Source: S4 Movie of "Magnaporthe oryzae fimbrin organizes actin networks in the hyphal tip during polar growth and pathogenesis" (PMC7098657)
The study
The authors use live-cell imaging to study the actin cytoskeleton of the rice blast fungus Magnaporthe oryzae (strain Y34) during hyphal growth and infection, and test the role of MoFim1, its only fimbrin (a protein family that cross-links actin filaments), using a knockout mutant.

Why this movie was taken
It compares actin in vegetative hyphae of three strains, one per panel: A (top) wild type, B (middle) Mofim1 knockout, C (bottom) the knockout complemented with MoFim1. Green is Lifeact-GFP, a peptide probe that labels actin filaments. Red arrows were added by the authors to mark actin at the Spitzenkörper (Spk, the organizing centre for hyphal growth) where they judged it present. Imaged on a Zeiss LSM880 Airyscan confocal. One clock (min:s) is printed in panel A, running from 0 to 7:45 over 94 frames, so about 5 s per frame. Scale bar 5 µm by the movie caption; the matching still figure gives 2 µm, so the scale is uncertain.

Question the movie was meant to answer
How are actin distribution, tip shape and tip growth over time in each of the three strains, and do they differ?

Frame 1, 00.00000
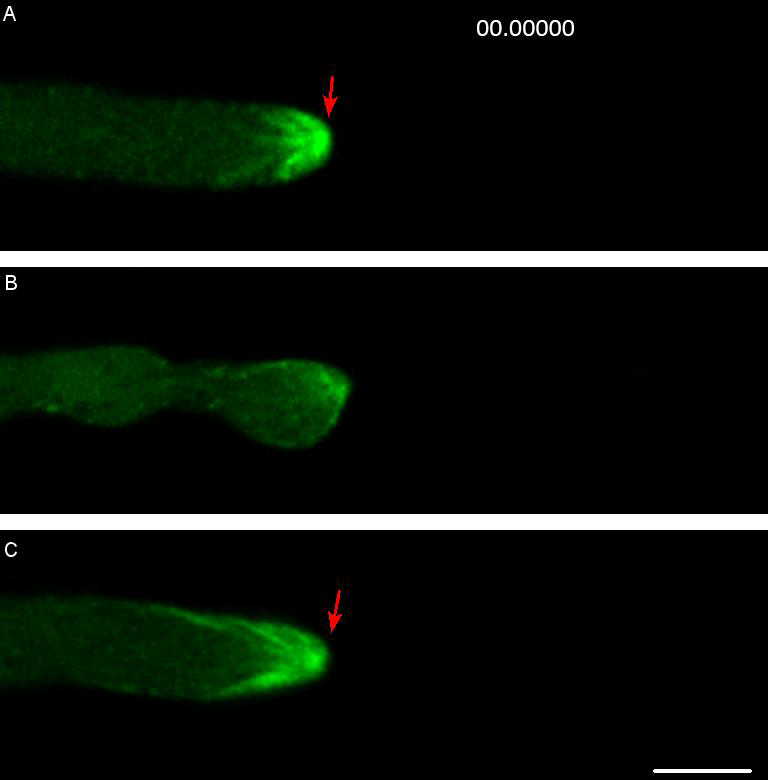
These are hyphal tips, which in filamentous fungi grow by inserting new membrane and wall at the apex while turgor pushes the soft dome outward. Secretory vesicles gather at the Spitzenkörper, and actin cables carry them over the last stretch; its position sets the growth direction. Actin patches behind the apex typically support endocytosis. Fimbrin bundles actin filaments. Tagged MoFim1 marks patches, the subapical collar and the Spitzenkörper in M. oryzae (PMC10803693), whereas Aspergillus fimbrin sits in patches but not at the Spitzenkörper (PMC12422587). Losing it could therefore disturb the tip directly or through endocytosis.

The wild type looks polarized: Lifeact-labelled actin is concentrated in a smooth, symmetric dome, with cables fanning back from the apex. The complemented hypha has the same organization, with a bright apical focus and long cables along its flanks, suggesting that restored MoFim1 is enough to build it.

The knockout has only a weak, diffuse actin enrichment at one shoulder of a swollen, lopsided tip, plus short cortical streaks or spots near the neck. Because the wall preserves past growth, its bulge, constriction and second bulge probably record alternating wide and narrow expansion. Its actin is therefore not absent but poorly focused, although Lifeact expression could contribute to the dimness. Whether any tip is extending cannot be judged yet.

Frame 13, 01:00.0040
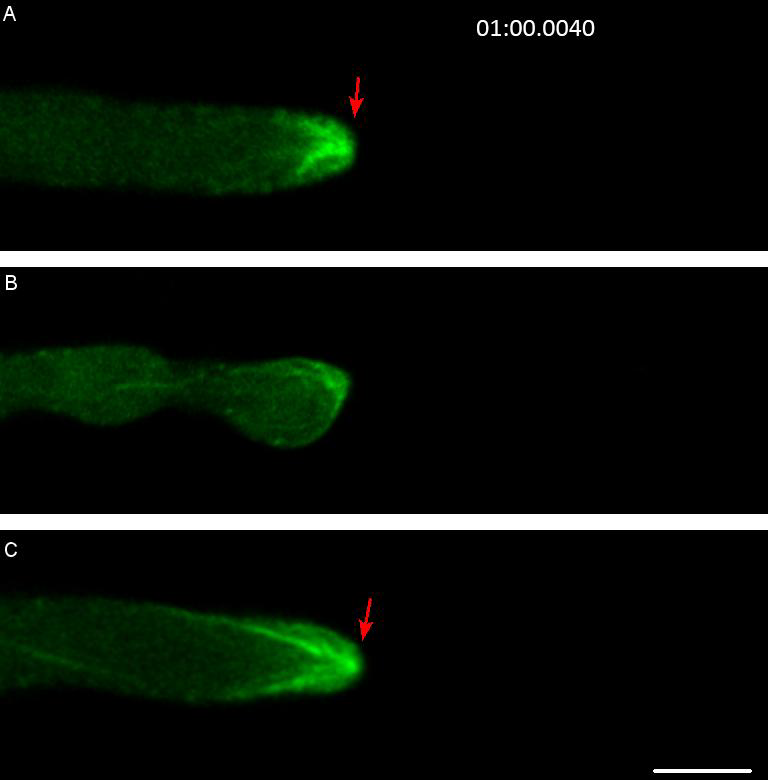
The two strains with MoFim1 are extending while the knockout is stalled. In one minute the wild-type apex advances about a quarter of a hyphal width, and the complemented apex somewhat further, both keeping a smooth dome. Their actin focus moves forward with the wall, while the cables behind it change arrangement within about 10 s. The apical array is therefore probably rebuilt continuously as the tip advances, with new cables converging on the Spitzenkörper and keeping secretion aimed at one point.

The knockout bulb neither lengthens nor visibly widens, and its actin stays biased to the same shoulder. It is not static, however: faint filaments come and go, and by the end thin cables arc around the bulb and a long one runs inside the older bulb up to the neck. Without fimbrin the hypha still makes long cables, beyond the short streaks seen at first, but they do not gather into a strong apical focus. Poor vesicle delivery could explain the stall, although a temporary growth pause remains possible.

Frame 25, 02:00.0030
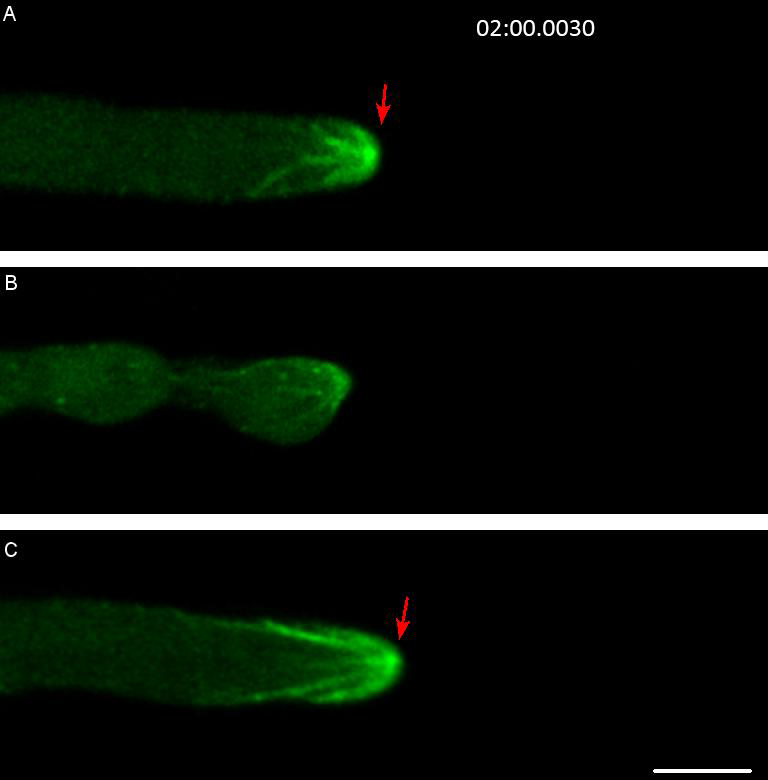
The two strains with MoFim1 keep extending steadily while the knockout barely creeps. The wild-type apex gains about another quarter of a hyphal width and the complemented one nearly half, both without changing dome shape. Complementation therefore restores fast polarized growth in this hypha, although one tip per strain says little about the difference in rate.

In both growing tips the cables rearrange between a tight V and a wider fan, yet keep converging on the advancing apex. The stable feature is the convergence point rather than any single cable, as expected if filaments turn over around a persistent Spitzenkörper.

In the knockout, the arcing cables fade while small actin spots, possibly endocytic patches, become clearer in both bulbs; a slight focus shift could also reveal them. By the end, a few short filaments point toward the same shoulder, which has narrowed by about a fifth just behind its apex. Allowing for slow backward drift of the bulb, this shoulder has advanced by perhaps a twentieth of the bulb's width. Some polarity thus persists without MoFim1, and wall is probably being added there already, though very slowly.

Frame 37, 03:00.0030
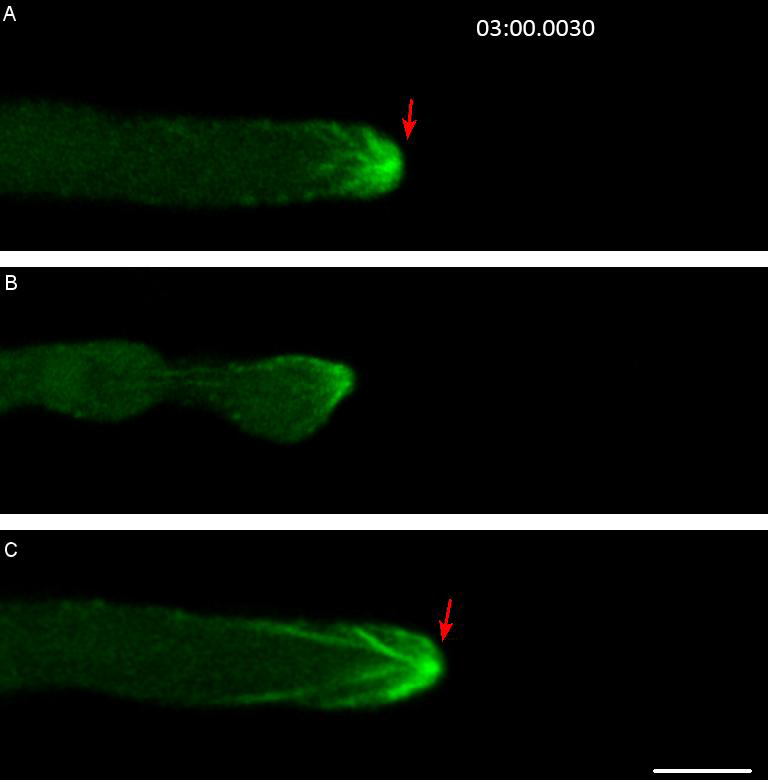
The knockout may be starting to repolarize, while both strains with MoFim1 keep extending: the wild type by about a quarter of a hyphal width and the complemented hypha by nearly half. In the knockout, filaments crossing the bulb give way to a slightly brighter cap at the same shoulder, now drawn into a small nose that is at most barely advancing. Thin cables also run through the neck, so tracks toward the tip exist. Without MoFim1, actin can therefore still mark a growth site, but its weaker gathering probably limits local secretion. A slight focus change could also sharpen the nose.

In the complemented hypha, an oblique subapical cable persists from about 2:15 to 3:00. Its rear part stays almost in place beside one flank while the apex advances by about a third of a hyphal width, so the cable lengthens instead of travelling with the tip. This refines the turnover idea: some cables outlast the rapid rearrangements, probably held at the flank and extended at the front. In Aspergillus, cables do grow by adding actin at their tip end (PMC4860496). MoFim1 cross-linking could stabilize such bundles, though this movie cannot show that directly.

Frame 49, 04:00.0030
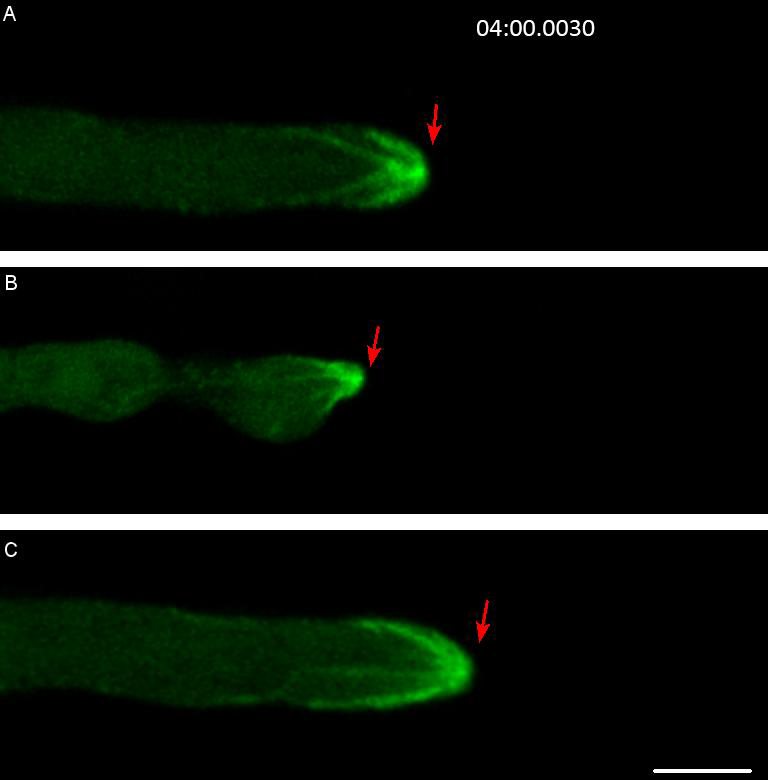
The knockout has resumed polarized growth: a narrow outgrowth now extends from the shoulder its actin had marked. Its front advances about a tenth of the bulb's width, while the wild-type and complemented tips each gain roughly a third of a hyphal width. The rest of the bulb keeps its shape, so new wall is probably being added locally while the older wall resists turgor.

The nose starts to lengthen by about 3:10-3:20 under a cap still little brighter than before. Only from about 3:45 does that cap condense into a bright apical focus with cables converging from both flanks; the authors mark Spk actin from 3:40. The earlier stall was thus a pause, and focused actin may follow renewed growth as much as drive it. In Neurospora, too, a visible Spitzenkörper accompanies faster elongation, without proof of which causes which (PMC12387980). Fimbrin may matter more for keeping the focus stable than for making it.

In the complemented hypha, the oblique cable breaks down to a flank remnant and disappears. From about 3:30 this tip slows to roughly half its earlier pace, and its apical spot begins to spread only near 3:50. Losing the cable may or may not cause the slowing.

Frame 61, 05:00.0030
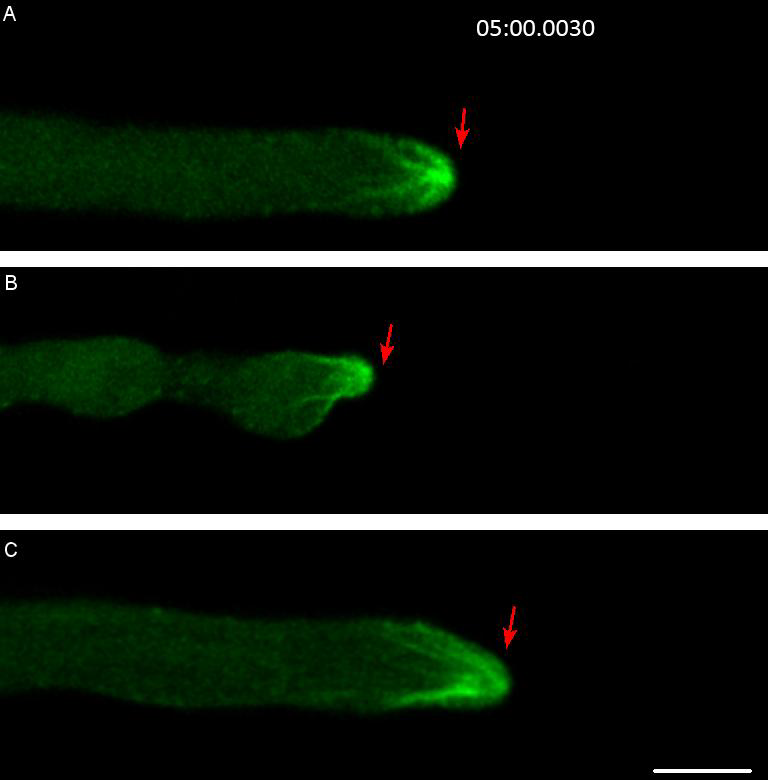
The knockout's actin is at its most focused while the complemented hypha temporarily loses its apical spot. From about 4:20 to 4:50 a spot as bright as the wild type's sits at the knockout's apex, with cables entering from the bulb's flanks and one curving back into the bulb. Only after 4:50 does it begin to spread and dim. Even so, the apex advances just over a third as far as the wild type's while the outgrowth becomes slightly wider. A visible focus is therefore not enough for fast growth; vesicle supply, endocytic recycling or the time needed to reorganize the tip could be limiting.

In the complemented hypha, the apical spot disperses by about 4:15. Until near 5:00 the brightest actin is two flank bundles meeting as much as half a hyphal width behind the apex, and by 5:00 one flank dominates. The tip nevertheless speeds up again after about 4:20, tapers and veers toward that flank, probably because the vesicle supply centre has moved off-axis. MoFim1 thus fixes neither the tip's shape nor an unbroken focus, and this tip keeps growing fast without a bright spot.

The wild type grows straight, its cables still meeting at the apex.

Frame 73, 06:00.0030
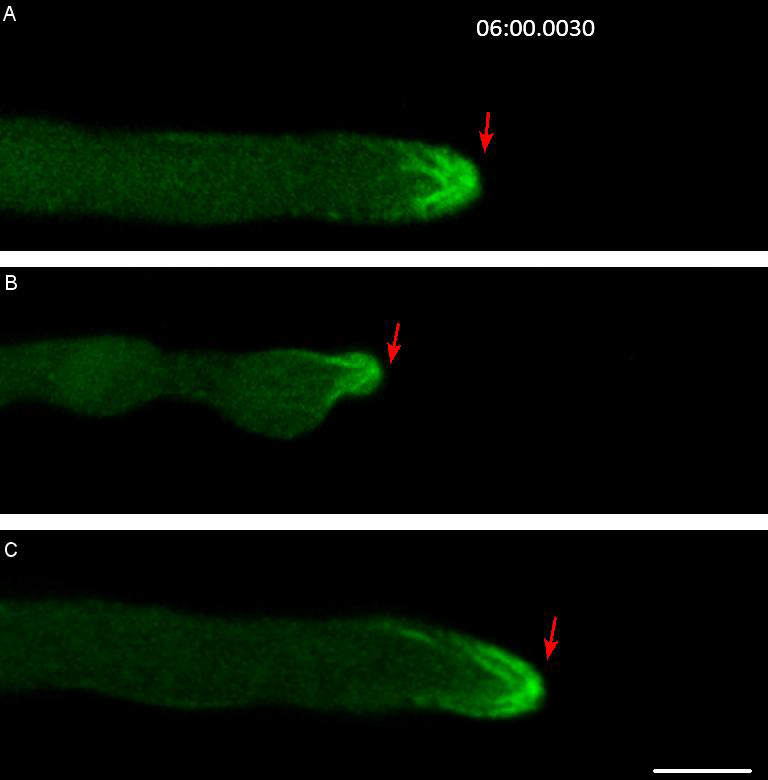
The knockout continues to elongate slowly while its actin focus flickers and then fades. Between about 5:20 and 5:35 a bright spot reappears in or just behind the apex, but from 5:40 it dims by about a quarter and spreads, although the authors still mark Spk actin there at 6:00. The apex advances about a third as far as the wild type's and a quarter as far as the complemented hypha's, and the outgrowth rounds into a small knob with a slight waist at its base. The cable curving into the bulb fades, while cables along both flanks still enter the knob. Tracks therefore reach the tip, and the weak step is probably holding them at one point. The waist may be an early repeat of the bulb-and-neck pattern, though it is still subtle.

In the complemented hypha, the strong flank bundle thins after about 5:20 as cables on the opposite flank become prominent and actin refocuses at the apex by about 5:35. The tip keeps growing fast and off-axis, so flank actin alone does not explain the veering: the apical focus's position probably matters more.

The wild type advances about 0.3 of a hyphal width while its cables tighten, then spread into a wider fan with a dimmer apex. A spread focus is thus not unique to the knockout.

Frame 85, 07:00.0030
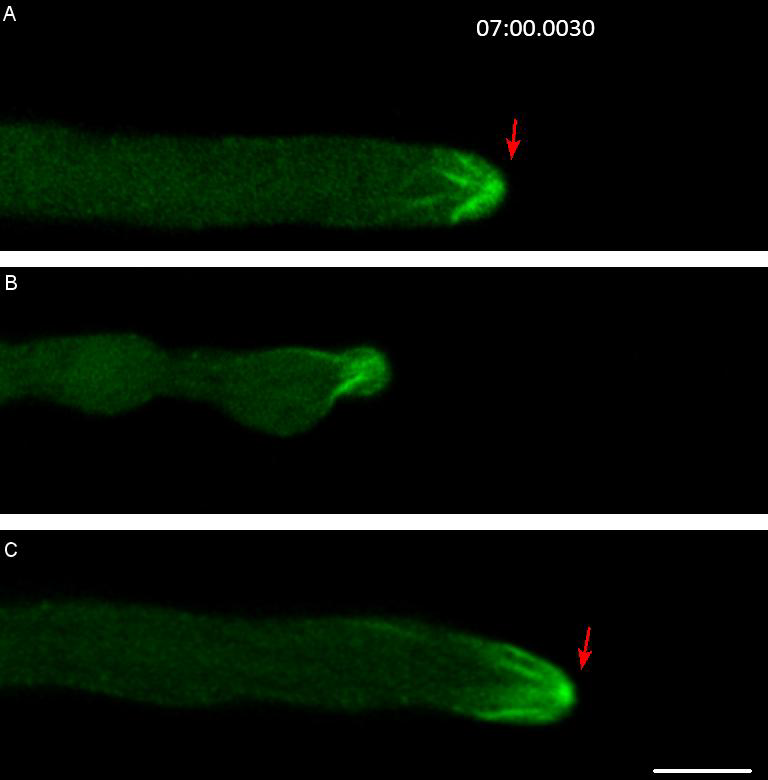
The knockout has lost its apical actin focus, and its outgrowth keeps swelling slowly as it lengthens. The authors stop marking Spk actin there by 6:10. Thick cables still run through the waist, and the bundle on the flank facing the bulb's bulge brightens, but they end inside the knob under a dim rim instead of meeting at one apical point. The apex advances about a quarter as far as the wild type's while the knob becomes roughly a twentieth wider, little different from the swelling seen while its focus was bright. Vesicles probably still arrive but are released over a broad dome, so turgor rounds it. The waist is now clear, as expected if cycles of narrow and wide growth build the bulb-and-neck outline. Low-level growth evidently does not need a visible focus, though a focus above or below the imaged plane could be missed.

Both strains with MoFim1 extend by about a third of a hyphal width. The wild type's apical actin dims further, then its broad cap resolves into cables meeting at the apex, without any clear change in rate. The complemented tip keeps a bright apical spot as bundles on its two flanks change strength.

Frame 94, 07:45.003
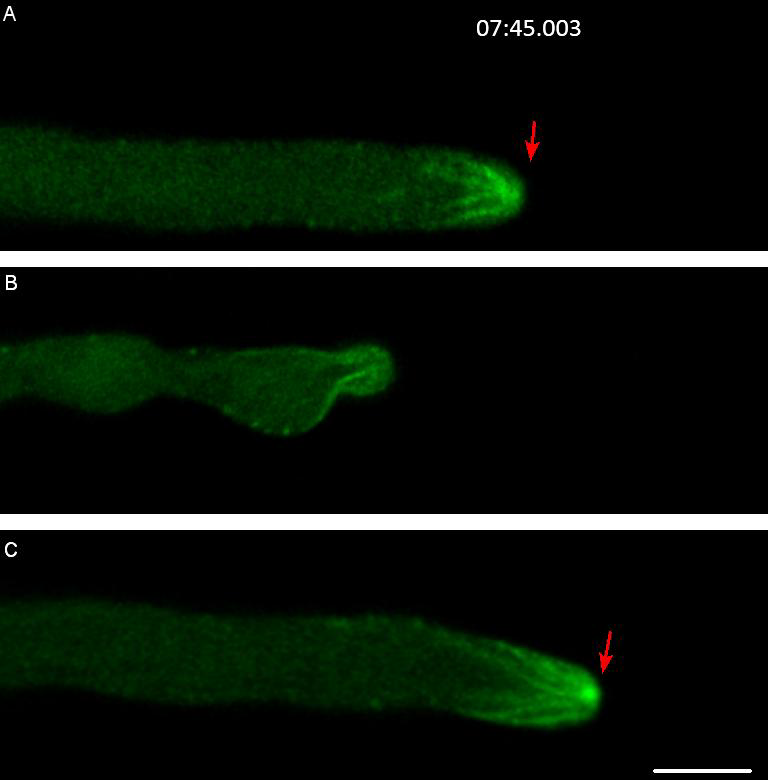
The knockout tip grows still more slowly as its actin shifts away from the growth site. The knob's apex advances about a fifth as far as the wild type's, or up to a third allowing for drift of the bulb, and it still widens by a few per cent, so growth is slow and broad but not arrested. The bright bundle at the waist thins, and by 7:40 a longer cable runs from inside the knob back along the bulb's flank, while small cortical spots, possibly endocytic patches, reappear around the older bulb. Tracks still enter the knob but meet at no apical point, and the apex is now its dimmest of the whole movie. Actin may be redistributing as polarity weakens, although a slight focus change could also reveal cortical cables and spots.

Both strains with MoFim1 extend by about a quarter of a hyphal width in these 45 s. The complemented tip keeps a bright apical spot, while the wild type's cables meet at or just behind its apex. Over the whole movie, the knockout makes cables and briefly a focus, but fails to hold it; strains with MoFim1 also lose or dim theirs but regain it while extending. MoFim1 probably stabilizes this convergence or speeds its recovery, though one tip per strain cannot establish how consistently.

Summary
Hyphae elongate by delivering wall and membrane to a soft apex that turgor pushes outward. Actin cables probably serve as the last transport tracks, converging where secretion is concentrated. Over 0:00-7:45 the wild type and complemented tips extend continuously, by about two and three hyphal widths, while individual cables rearrange. Their focus is not unbroken: the complemented tip slows by about half near 3:30-4:15, loses its apical spot from about 4:15 to 5:00, veers, and has refocused by 5:35. The wild type's focus dims near 6:00-6:40 without slowing.

The knockout starts as a lopsided bulb with weak actin at one shoulder and barely creeps until about 3:00. A narrow outgrowth then lengthens, and from 3:45 its cap condenses into a focus that peaks at 4:20-4:50, flickers until 5:35 and then fades. The outgrowth becomes a knob with a waist by 7:00 and slows further by 7:45 as actin extends back along the bulb's flank. MoFim1 therefore seems dispensable for making cables or a transient focus, but probably helps keep or recover the focus.

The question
The strains differ, and the movie answers partly: clearly for these three hyphae, but not for strain averages. Wild type and complemented tips keep rounded domes, or a tapered one after the veer, and recover any lost focus while extending. The knockout has poorly focused actin at 0:00 and 2:00, a focus from about 3:45 to 5:35, and flank bundles at 7:00 and 7:45. Its bulbous tip advances about a quarter as far as the wild type's, slightly underestimated because the bulb drifts backward. Complementation links the defect to MoFim1, and a later study also found no stable Spitzenkörper actin in the knockout (PMC10803693). The cause may be direct or through endocytic patches: Neurospora lacking coronin, a patch protein absent from the apex, also loses its Spitzenkörper intermittently and grows irregular hyphae (PMC3365027). One hypha per strain, one optical plane and an uncertain scale leave consistency and absolute rates open.

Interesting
1. The knockout's outgrowth emerges from the shoulder weakly marked by actin since 0:00, and it begins before the bright focus forms. A polarity landmark may persist without strong actin focusing. Confidence is moderate. Imaging a polarisome or Cdc42 marker, then briefly depolymerizing actin, would test whether the site survives.

2. Small actin spots in the knockout are more numerous before 2:00 and after 7:15 than at 4:00-6:30. Patches and cables may compete for actin: in fission yeast, inhibiting Arp2/3 depletes patches and produces excess formin cables (PMC6557641). Confidence is low, because spots stay few for about a minute after the focus fades and focal shifts could reveal them. Z-stacks with an endocytic patch marker and mild Arp2/3 or formin inhibition would test it.

3. Actin focus and growth are only loosely coupled. The knockout's outgrowth starts before its bright focus and widens gradually whether or not the focus is present, while the complemented tip regains fast growth before its spot returns. The bulb-and-neck outline may still record polarity failures, but confidence is low with one cycle seen. Longer imaging of many knockout tips with vesicle and Spitzenkörper markers would show whether focusing leads or follows tip growth.

